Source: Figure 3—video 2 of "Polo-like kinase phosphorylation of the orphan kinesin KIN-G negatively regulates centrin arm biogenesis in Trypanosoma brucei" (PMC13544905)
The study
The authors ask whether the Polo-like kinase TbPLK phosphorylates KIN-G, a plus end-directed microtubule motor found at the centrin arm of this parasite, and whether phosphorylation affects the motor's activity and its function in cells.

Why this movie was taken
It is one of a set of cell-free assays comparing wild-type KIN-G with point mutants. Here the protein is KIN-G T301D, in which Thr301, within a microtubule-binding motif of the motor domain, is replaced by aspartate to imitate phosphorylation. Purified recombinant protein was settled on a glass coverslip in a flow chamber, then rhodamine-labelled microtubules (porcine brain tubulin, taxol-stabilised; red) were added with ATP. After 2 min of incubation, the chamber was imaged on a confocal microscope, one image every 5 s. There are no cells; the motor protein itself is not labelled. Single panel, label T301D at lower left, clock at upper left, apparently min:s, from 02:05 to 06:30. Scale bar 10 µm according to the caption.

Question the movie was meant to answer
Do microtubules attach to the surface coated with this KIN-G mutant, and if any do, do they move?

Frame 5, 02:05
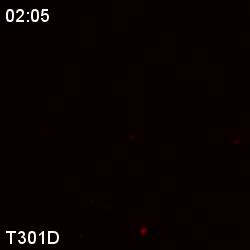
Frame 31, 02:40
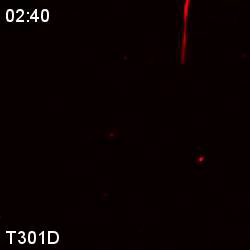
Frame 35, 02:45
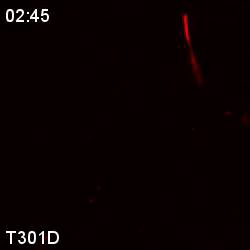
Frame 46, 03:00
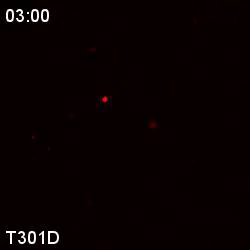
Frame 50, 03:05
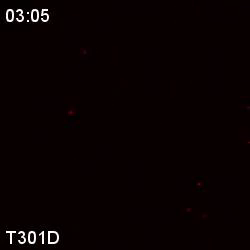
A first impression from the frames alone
The one long microtubule advances evenly, and its rear end stays on the old track while its front swings off. Seen: the tip moves in by slightly under a tenth of the field width per 5 s image. At 02:45 the newly visible rear end lies close to the line the filament occupied at 02:40, and the filament's length implies the rear moved forward by about the same step. Only the front has left the line, dim and blurred, and a blurred remnant at the rear position is reported at 02:50. Established: a taxol microtubule is stiff, and a rear that follows the track while the front lifts is possible when few motors hold the filament. Inference: the notes favoured free drift, but brief motor-driven transport by one or two weakly bound T301D motors at the rear, ending in detachment, also fits. It would mean the mutant can still step while failing to hold. Against this, the pace is about twice the wild-type step given in the notes, so flow along the filament's axis is at least as likely.

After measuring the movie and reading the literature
A binding-defective motor may briefly slide one filament
In a movie of a motor mutant said to have lost microtubule binding, one of two sharp long microtubules seen slides evenly past one spot on the glass and is gone once its rear end nears that spot; one weak motor could do this, but the slide is faster than any sustained normal gliding measured here and no control without fuel or motor exists.

Two things limit this finding before anything else. No control without ATP or motor exists, so nothing shows that the mutant motor did the work. And the pace is too high for ordinary gliding: 20-22.5 px in each of three 5 s steps, whereas none of 121 three-image tracks in the wild-type, T301A and T284D movies has two steps of 20 px or more, and the fastest averages 18.7 px.

What is seen is one event. The T301D movie is nearly empty; of its two sharp long filaments, one, at the upper edge from 02:30 to 02:45, persists and moves. Its tip advances evenly and a dim mark inside it keeps about 38 px behind the tip, so the body as a whole moves along its axis. The first reader's second claim needs correction. The rear does not lie along the old track at 02:45; it crosses it near y=19 with reversed tilt, while the front swings away and blurs. The filament is gone in the next image, when its rear would have passed that place.

This is how a filament held by one motor should behave: it slides through one point, swivels, and is released at its rear end. About 45% seems fair for that explanation. The geometry alone is weaker than it looks. The 02:35 and 02:40 lines coincide over much of their length, so a third line crossing them makes a node easily, and 116 of 121 normally gliding tracks also meet within 0.5 px somewhere. Free drift is less likely: simulated rods match both steps and node in 0.02-2% of trials, depending on assumed pixel size and drag, for a hand-picked event. Flow pulling the filament past a passive tether explains the high speed and stays at about 30%; free spots show no flow in that direction, but the test is weak.

The movie with TbPLK-treated KIN-G holds one similar event, four images meeting within 0.27 px, but its pace is uneven, slower on average (14-16 px), and its last stub misses the node by 4 px. Unphosphorylated motor could explain it.

The paper reports lost binding. Its counts use the last image and its speeds need 100 s of motion, so such events would not be plotted. Its plots could not be seen. The nearest opened precedent is KIF5C S176D, a weakly binding phosphomimetic that still moves in neurons. What is left as new is a single possible instance for KIN-G T301D, undecided without faster imaging with and without ATP.

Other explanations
(1) Flow drawing the filament through a passive weak tether or along the glass, about 30%. FOR: explains speed above gliding, even steps, release. AGAINST: no excess of spot displacements along +y (13 vs 7.9 expected by chance, 16 in the reverse direction), an underpowered test; a flow strong enough to suppress axial scatter should hold the front straight, yet it swung roughly 0.2-0.3 rad (inference). (2) Free drift, with or without mild flow, about 15%. AGAINST: simulated rigid rods meet both criteria (axial steps within 2.5 px, node within 0.5 px) in 0.02-2% of trials over assumed pixel sizes 0.17 and 0.3 um and wall drag. FOR: event hand-picked; pixel size assumed; the highest-drag case is 2%; free rods were never tracked as a control. (3) Several anchors, some outside the field, about 10%: 02:35 and 02:40 coincide over y 17-33, and the part at y=1 moved 3.5 px between 02:30 and 02:35. (4) Stage drift or repeated images: a spot on the left edge stays put later, image changes are regular; negligible.

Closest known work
Nearest: PMC4791394, opened (found passages): phosphomimetic KIF5C S176D binds microtubules weakly, yet 50% stays bound and motile in neurons. Same: weak binding with retained motility after a phosphomimetic change in the motor domain. Differs: other kinesin, site and assay. Also opened: PMC13544905 (same movie, reports loss of binding only); PMC11633155 (WT KIN-G gliding about 0.46 um/s, ATP-dependent); PMC6510761 (kinesin-1 at low surface density, tips moving out of plane, no correlation of velocity with motor number; cites Howard, Hudspeth and Vale 1989, not opened). Swivelling about one motor with release at the rear end is established knowledge. Left as new: a possible single instance for KIN-G T301D.

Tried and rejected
Rear following the old track: lines cross. Node as proof of a single site: rejected after the control run, since 116 of 121 gliding tracks pass it. Pace as within WT range: narrowed, since 0 of 121 tracks sustain it. Flow test by free spots: no directional excess, underpowered. Automatic tracking finds nothing in T301D or PLK movies because events touch the field edge, so these two were measured by separate centreline fits and are not strictly the same measurement. Fluorescent anchor at the nodes: none persistent. PLK event, against my reading: node-to-rear distances 68, 51, 49, 24, 5 px (threshold 15) or 61, 38, 23, 23, 5 (threshold 25), so uneven, mean 14-16 px per 5 s, slower than the T301D event; the final stub misses the node by about 4 px; at 04:15 the filament is dim at the node. WT matches of 22-23 px with short rods may be mislinks.

